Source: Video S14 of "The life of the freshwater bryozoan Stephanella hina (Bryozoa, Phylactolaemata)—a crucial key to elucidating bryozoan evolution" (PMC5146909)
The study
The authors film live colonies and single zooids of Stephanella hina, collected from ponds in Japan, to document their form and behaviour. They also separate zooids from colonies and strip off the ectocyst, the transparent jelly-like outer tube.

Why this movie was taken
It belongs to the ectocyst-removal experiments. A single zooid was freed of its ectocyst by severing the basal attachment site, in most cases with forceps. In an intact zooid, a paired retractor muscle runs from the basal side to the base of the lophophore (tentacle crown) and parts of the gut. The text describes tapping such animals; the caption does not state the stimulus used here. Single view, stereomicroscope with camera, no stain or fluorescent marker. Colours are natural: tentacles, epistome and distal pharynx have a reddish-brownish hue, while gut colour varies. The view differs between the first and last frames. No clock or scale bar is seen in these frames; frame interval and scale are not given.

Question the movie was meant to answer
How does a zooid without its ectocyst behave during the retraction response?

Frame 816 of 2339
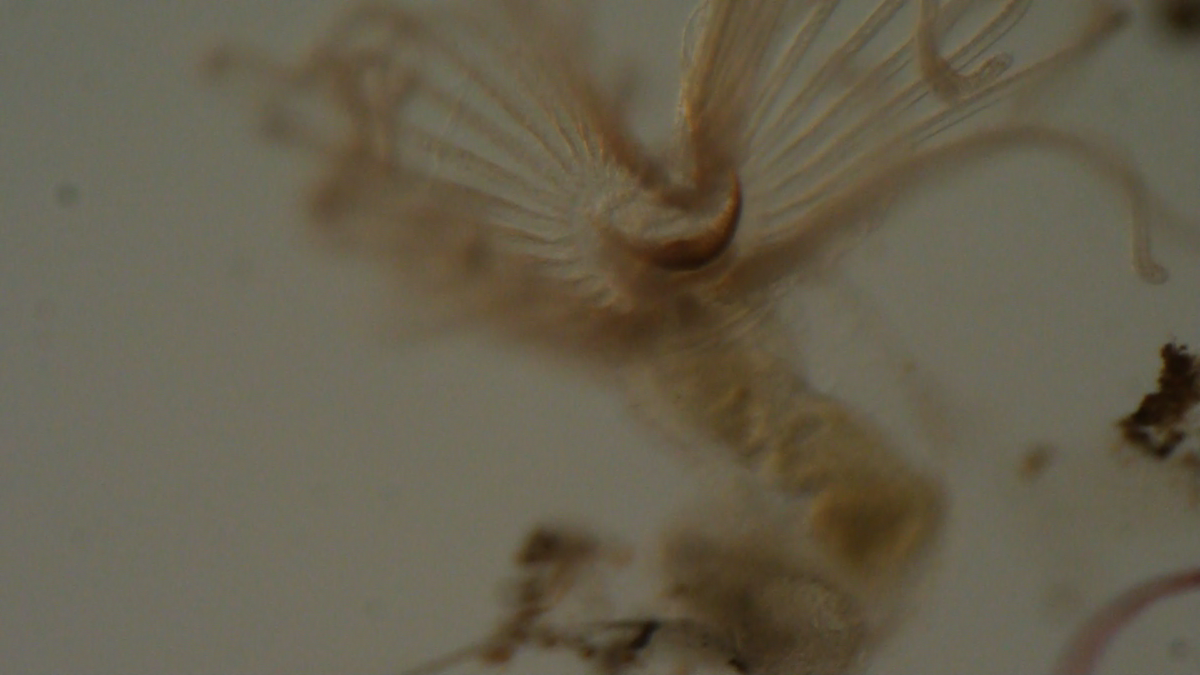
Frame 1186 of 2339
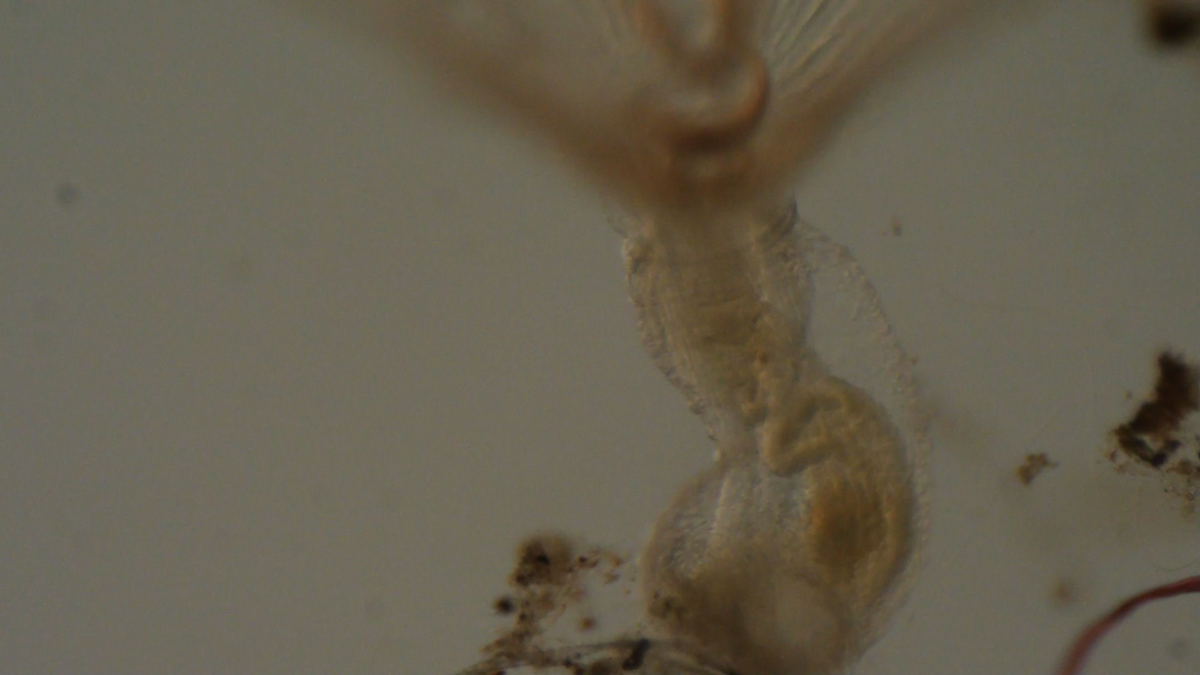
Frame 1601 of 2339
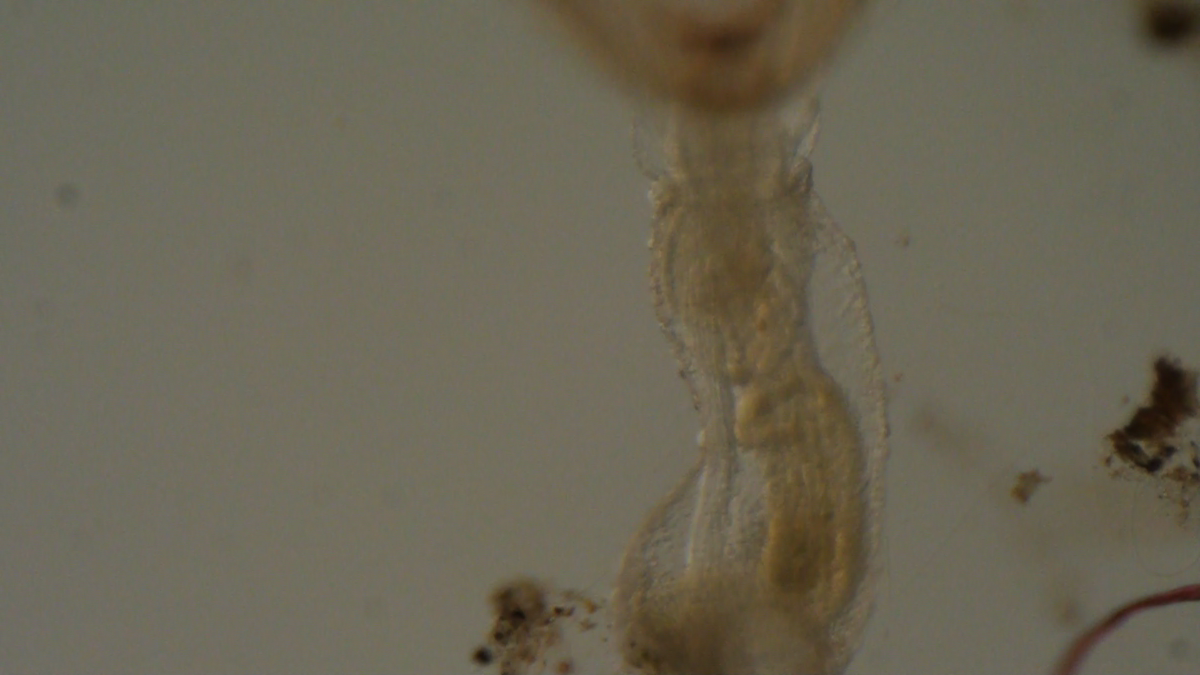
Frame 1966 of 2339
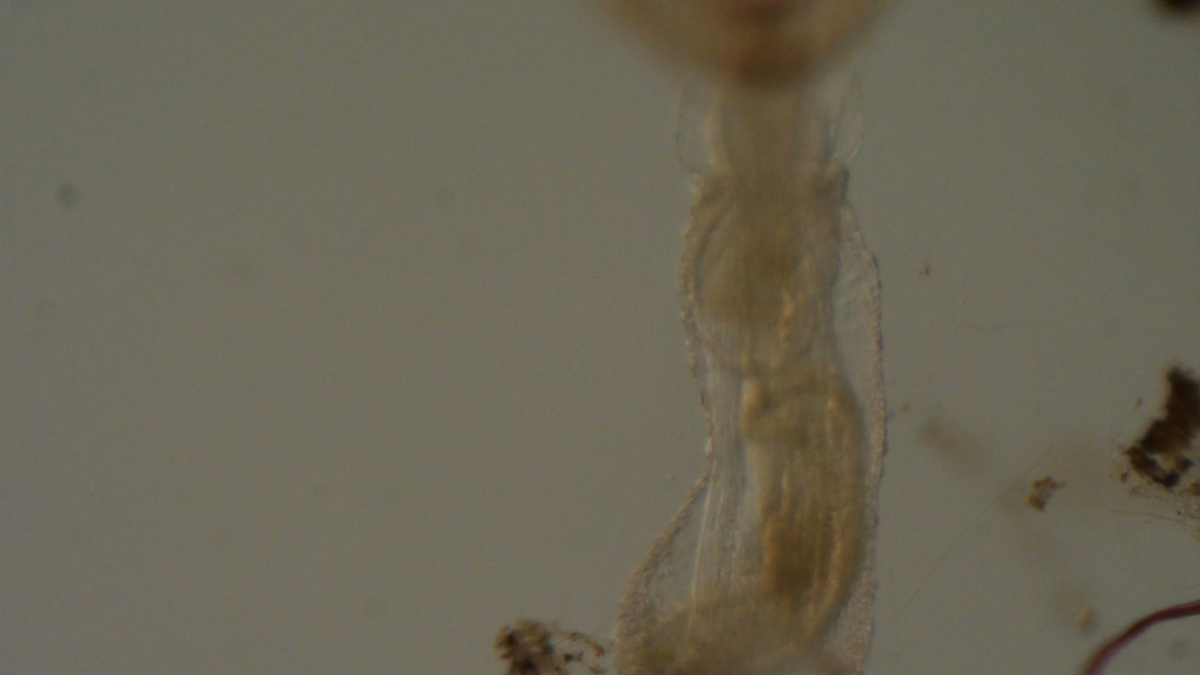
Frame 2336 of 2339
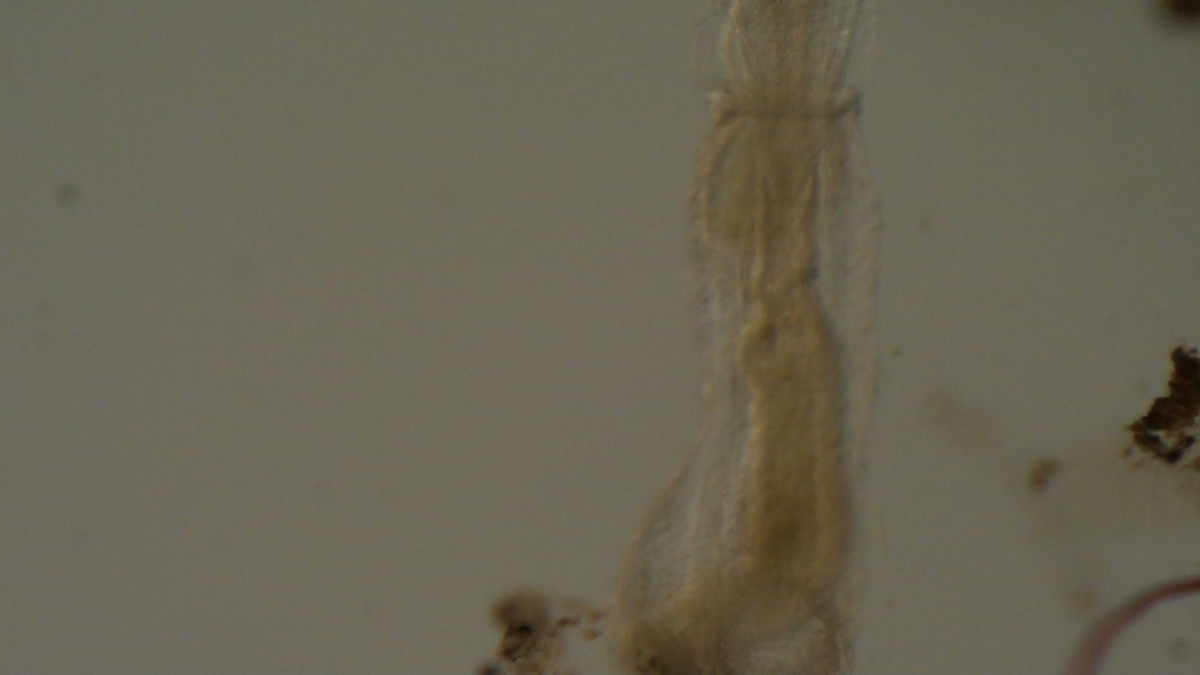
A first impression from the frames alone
Retraction seems to stop at a set point: the neck is tucked in, but the crown is never swallowed. At rest the crown base stands on a long neck above the ragged collar (frames 1-134). When focus returns to the trunk (about 934-1186), the collar lies almost directly under the crown. A long neck then re-emerges (1401-2336). So the retractor did more than crumple the trunk: true withdrawal apparently ran as far as the lophophore base and halted there. This sharpens the notes' view that the body shortened instead of entering the trunk. Inference: the ectocyst or a firm anchor may be needed mainly for the last step, pulling tentacles through the orifice. The collar was out of focus during the fast pull itself, so tucking at that moment was not directly seen.

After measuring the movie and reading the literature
Stripped zooid tucks its neck, not its crown
In two filmed moss animals that had been stripped of their jelly tube, one pull drew the neck and upper gut back through the body opening but left the tentacle crown outside.

What is missing comes first. No zooid stripped of its jelly tube is pulled twice from full extension, and none is pinned, so neither a 'set point' nor its cause can be tested here. An intact zooid in S7 stops at many depths, which speaks against a fixed stop in general. The claim kept is narrower: in 2 of 2 stripped zooids whose neck can be seen, one pull each, the neck goes in and the crown stays out.

In S14 the crown base stands 135 px above the collar at rest, 21 px just after the pull (same zoom, both sharp) and about 3 px at frame 1001 after zoom correction. Contrary to the first reader's note, the collar is visible just after the pull, flush with the crown on one side and hanging as a loose flap on the other. Tilt could fake a short neck, but could not push the gut deeper. The junction of foregut and caecum lies 37 px deeper below the collar at frame 169 and 65 px at 1001. With 10 px landmark error the ranges are 3-70 and 35-97 px; with 20 px error the first includes zero and the second only just excludes it. Neck accounts for about 41% (30-53%) of the lost length. The foregut also crumples, so not all lost neck was swallowed, and the junction does not rise again while the neck partly re-emerges.

In S15, stripped the day before, a green gut segment lies largely outside the collar at rest and inside a ballooned trunk after the pull, with all tentacles outside. S13 shows the crown out but is too coarse for the neck. Intact zooids in S4 and S7 swallow the crown. S6 cannot test it.

Seen, then, is the tucked neck. Untested are the muscle responsible and why the crown stays out: poor anchor, splayed tentacles, no room, or injury. S15 had begun to regrow its basal attachment, which complicates the anchor view.

The source says these zooids 'merely shorten their trunk'. Its Fig. 5a shows a solitary zooid with no visible neck, but its treatment is not stated. Later anatomy of the same species calls the tentacle sheath introvertable, and normal retraction inverts it. The mechanism is ordinary. What is left as new is a modest correction: partial introversion survived loss of the tube in these two animals.

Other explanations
1. The neck only folds, tilts or crumples beneath the crown (about 12%). For: the crown turns face-on; the left flap hangs well below it; the foregut shortens by a third or more; the gut shift at 169 depends on landmark error. Against: deeper junction at 1001, and the gut segment inside the trunk in S15.
2. Trunk shortening only, as the source states (about 5%). Against: 30-53% of the lost crown-to-base length is neck.
3. Focus or zoom artefact (about 3%). Against: frames 133 and 169 share one zoom and are both sharp.
Cause of the stop, none tested:
 a. No firm anchor (the first reader's and the paper's view). For: the anchored zooids in S4 and S7 swallow the crown. Against a simple form: S15 has a regrown basal attachment and still leaves the crown out, although its ectocyst scrap swings with the animal.
 b. Splayed crown too wide for the orifice. For: tentacles spread in S14 and tangled in S15, bundled in S4 and S7. The splay may be a result.
 c. No room or pressure relief: S15's trunk balloons.
 d. Injury, fatigue or weak stimulus.

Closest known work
Nearest: PMC5146909 (source, opened), same movie: crown left out and trunk shortened. Left as new: the neck and foregut enter the trunk.
PMC7654017 (S. hina morphology, 2020; passages opened): a 'thin introvertable tentacle sheath' from diaphragm to lophophore base, and a glandular basal pad where the retractor is anchored. It supplies the anatomy; no stripped-zooid retraction in the passages read.
PMC5688826 (passages opened): normal retraction pulls crown and invaginable tentacle sheath through the orifice; intact anatomy.
PMC9580149 (passages opened): zooids separated from ectocyst only for staining.
The source cites an earlier ectocyst removal in Lophopus crystallinus (ref. 51); not found or read.

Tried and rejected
Feature-matching for zoom failed (no SIFT) and was replaced by debris separations. The clump template alone gave a flat scale optimum and the mouth template failed once defocused. Green segmentation in S15 tracks the gut segment but gives no collar distance. S13 is too coarse to measure a neck. S6 was opened as a possible third stripped zooid; it is an intact zooid in its ectocyst with the crown end out of view. Collar-to-junction does not fall during re-emergence (127-131 px), so the idea that the gut slides out with the neck was dropped for that period.

